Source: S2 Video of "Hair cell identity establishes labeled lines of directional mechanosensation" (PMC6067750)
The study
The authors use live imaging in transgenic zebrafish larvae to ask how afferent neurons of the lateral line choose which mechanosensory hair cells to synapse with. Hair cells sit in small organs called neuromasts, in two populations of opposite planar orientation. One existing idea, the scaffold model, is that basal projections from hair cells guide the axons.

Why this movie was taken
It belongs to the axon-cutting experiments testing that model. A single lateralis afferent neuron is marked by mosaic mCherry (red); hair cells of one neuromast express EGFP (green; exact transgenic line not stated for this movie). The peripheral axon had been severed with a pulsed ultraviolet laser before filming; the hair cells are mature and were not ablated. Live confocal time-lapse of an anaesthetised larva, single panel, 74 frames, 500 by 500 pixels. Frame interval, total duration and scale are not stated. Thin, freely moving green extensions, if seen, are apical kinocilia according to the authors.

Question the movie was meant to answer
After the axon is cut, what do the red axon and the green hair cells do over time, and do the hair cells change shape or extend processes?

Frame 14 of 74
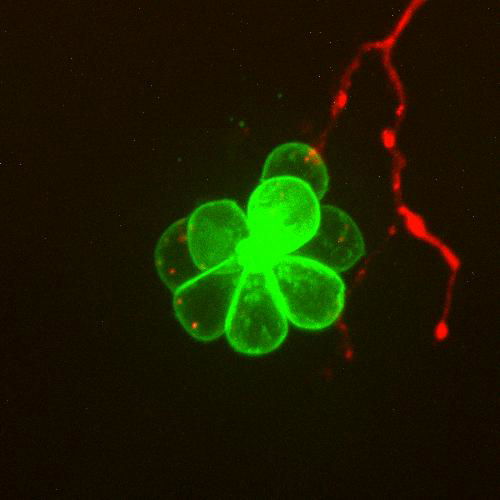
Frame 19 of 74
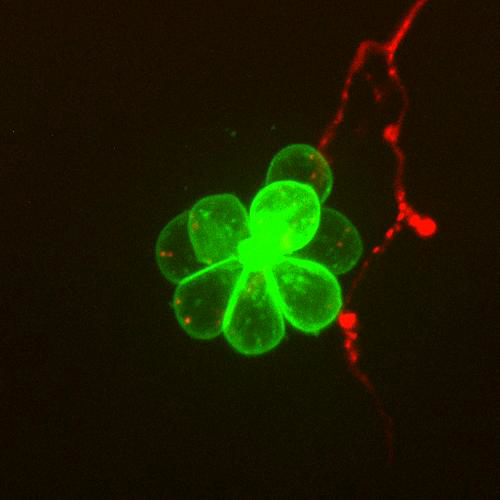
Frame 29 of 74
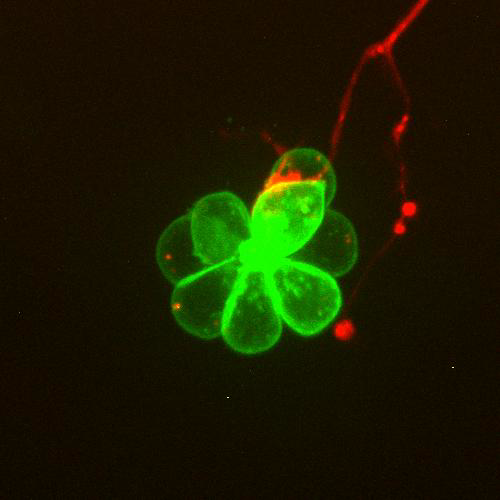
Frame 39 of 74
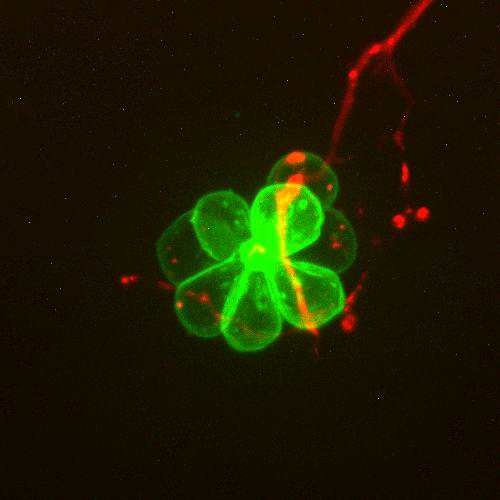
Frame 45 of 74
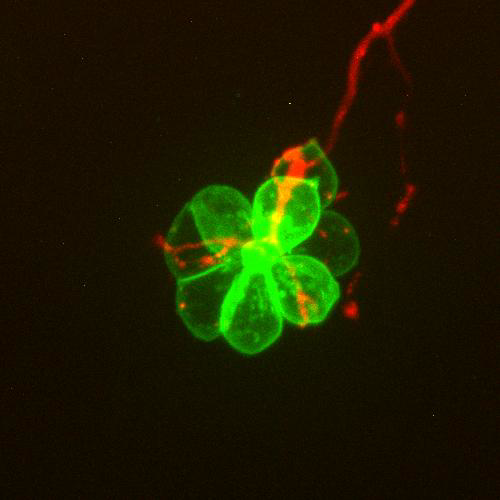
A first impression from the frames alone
The regrowing axon holds its neighbours but bypasses, then repeatedly fails to hold, one hair cell beside its path. Seen: the first branch and mid-shaft collateral run beside this cell, yet the lasting arbor forms on the outermost cell, the bright cell and the lower cell (frames 28-59). From about frame 61 a side branch crosses into the dim cell, becomes nearly continuous around frames 65 and 69, then is almost gone by frame 74. Known: a lateralis afferent mostly contacts cells of one orientation. Inference: the axon may sample and reject a cell of the wrong orientation by contact, or this cell may be deeper, immature or already occupied by an unlabelled axon.

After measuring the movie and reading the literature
Regrowing nerve ending reaches one cell late, intermittently
A cut nerve fibre growing back to a fish sense organ settles early on three of eight cells and reaches the other five only later and loosely, so its late, unsteady contact with one cell beside its path looks like the ordinary probing of a regrowing fibre; whether that cell was rejected was not tested.

The test that would decide the proposed cause, hair-bundle orientation of this cell and its neighbours, cannot be run: orientation is not readable in this flattened movie and the paper gives none for it. There is also no z-stack and no frame after 74. So the cause is untested, and all counts are from one axon and eight cells.

What is seen. With tracked outlines, 3 of 8 cells are held early and to the end: the outermost from frame 14, the bright one from 27, the lower axon-facing one from 31. The dim cell shows brief visits at 38-39 and 54-55. The collateral passes 12-14 pixels outside it in frames 13-18. From about frame 60 a branch crosses the bright cell into it, and red is present in all 11 frames from 63 to 73, though in changing pieces and not as one fixed branch. At 74 it is nearly empty.

'Repeatedly fails to hold' is therefore too strong: two short visits, one longer unsteady contact, one low final frame. Nor is the late arrival special: 5 of 8 cells lack lasting red in frames 28-42, and four of them are not this one. In 60-73 it is on in 11 of 14 frames, against 8 and 9 for two far-side cells.

Some measurements go against an ordinary reading. The dim cell has the lowest total at all three thresholds, by 2-3 frames. At frame 74 it alone is below the standard threshold, and the frame is not globally defocused. At the highest threshold its contact is patchy. Yet 10 of 26 earlier losses across all cells reverse in the next frame, including 5 of 9 large ones, so one final frame does not show lasting withdrawal.

The likeliest account, an inference, is exploratory outgrowth: a stable core, then mobile probing branches. The source paper prints this branch in the dim cell in Fig 2O, and Fig 6E says regenerating axons explore and transiently interact with hair cells. PMC2637426 had reported transient thin neurites beside stable bulged ones, and one lost contact with an opposite-polarity cell. In the developmental movie S1 one of four tracked cells loses its red, from 21% to 1% of area, while two keep theirs.

Rejection by polarity, an unlabelled axon already in place, and a local depth shift all remain open. What is left as new is a timetable for one cut axon on mature cells. A longer z-stack recording with orientation scored at the end would settle the rest.

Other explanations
1. Orientation-based rejection. Untested: orientation is not readable here and not given for S2. For: single afferents end on one orientation (Fig 3; PMC2637426); lowest occupancy; a sharp last drop. Against: 11 frames of contact and a loss of one final frame; all eight cells are visited. About 15-20% as the specific cause; it is compatible with exploration. 2. Depth or focus. Global defocus at frame 74 is excluded; a local axial shift is not. About 10% for that drop. The cell is within the stack, since red is sharp in it at 72-73. 3. Already occupied by an unlabelled axon: plausible, untestable with one labelled axon, 5-10%. 4. Immature cell: below 5%; the paper calls the cells mature and puncta are present from the start.

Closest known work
Nearest: PMC2637426 (opened, passages). Same: single labelled afferent, time-lapse, short-lived thin neurites beside stable bulged ones; one contact with an opposite-polarity cell that destabilised; trial and error during re-innervation. Differs: orientation scored; regeneration after neomycin killing of hair cells, not axon cutting. What is left as new: only a per-cell timetable for one cut axon on mature cells, in one animal. PMC6067750 (source, opened): general statement in Fig 6E. PMC4441055 (opened, passages): contacts with nascent cells transitory at first, then stable. PMC5997450 (opened, passages): terminals lie beside cells of both polarities, synapses nearly all with one. PMC5935481 and PMC11318972: search results only, not opened.

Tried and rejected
Keyframed ellipses lagged the cells and gave a false loss in the outermost cell; replaced by tracked outlines. Global defocus as the cause of the frame-74 drop: tested and rejected. Thresholds +25, +35, +50 compared: the held cells change little, the dim-cell gaps do. Gap to the collateral after frame 18 not used, because the other arbor contaminates it. Hair-bundle orientation not readable in the green frames.

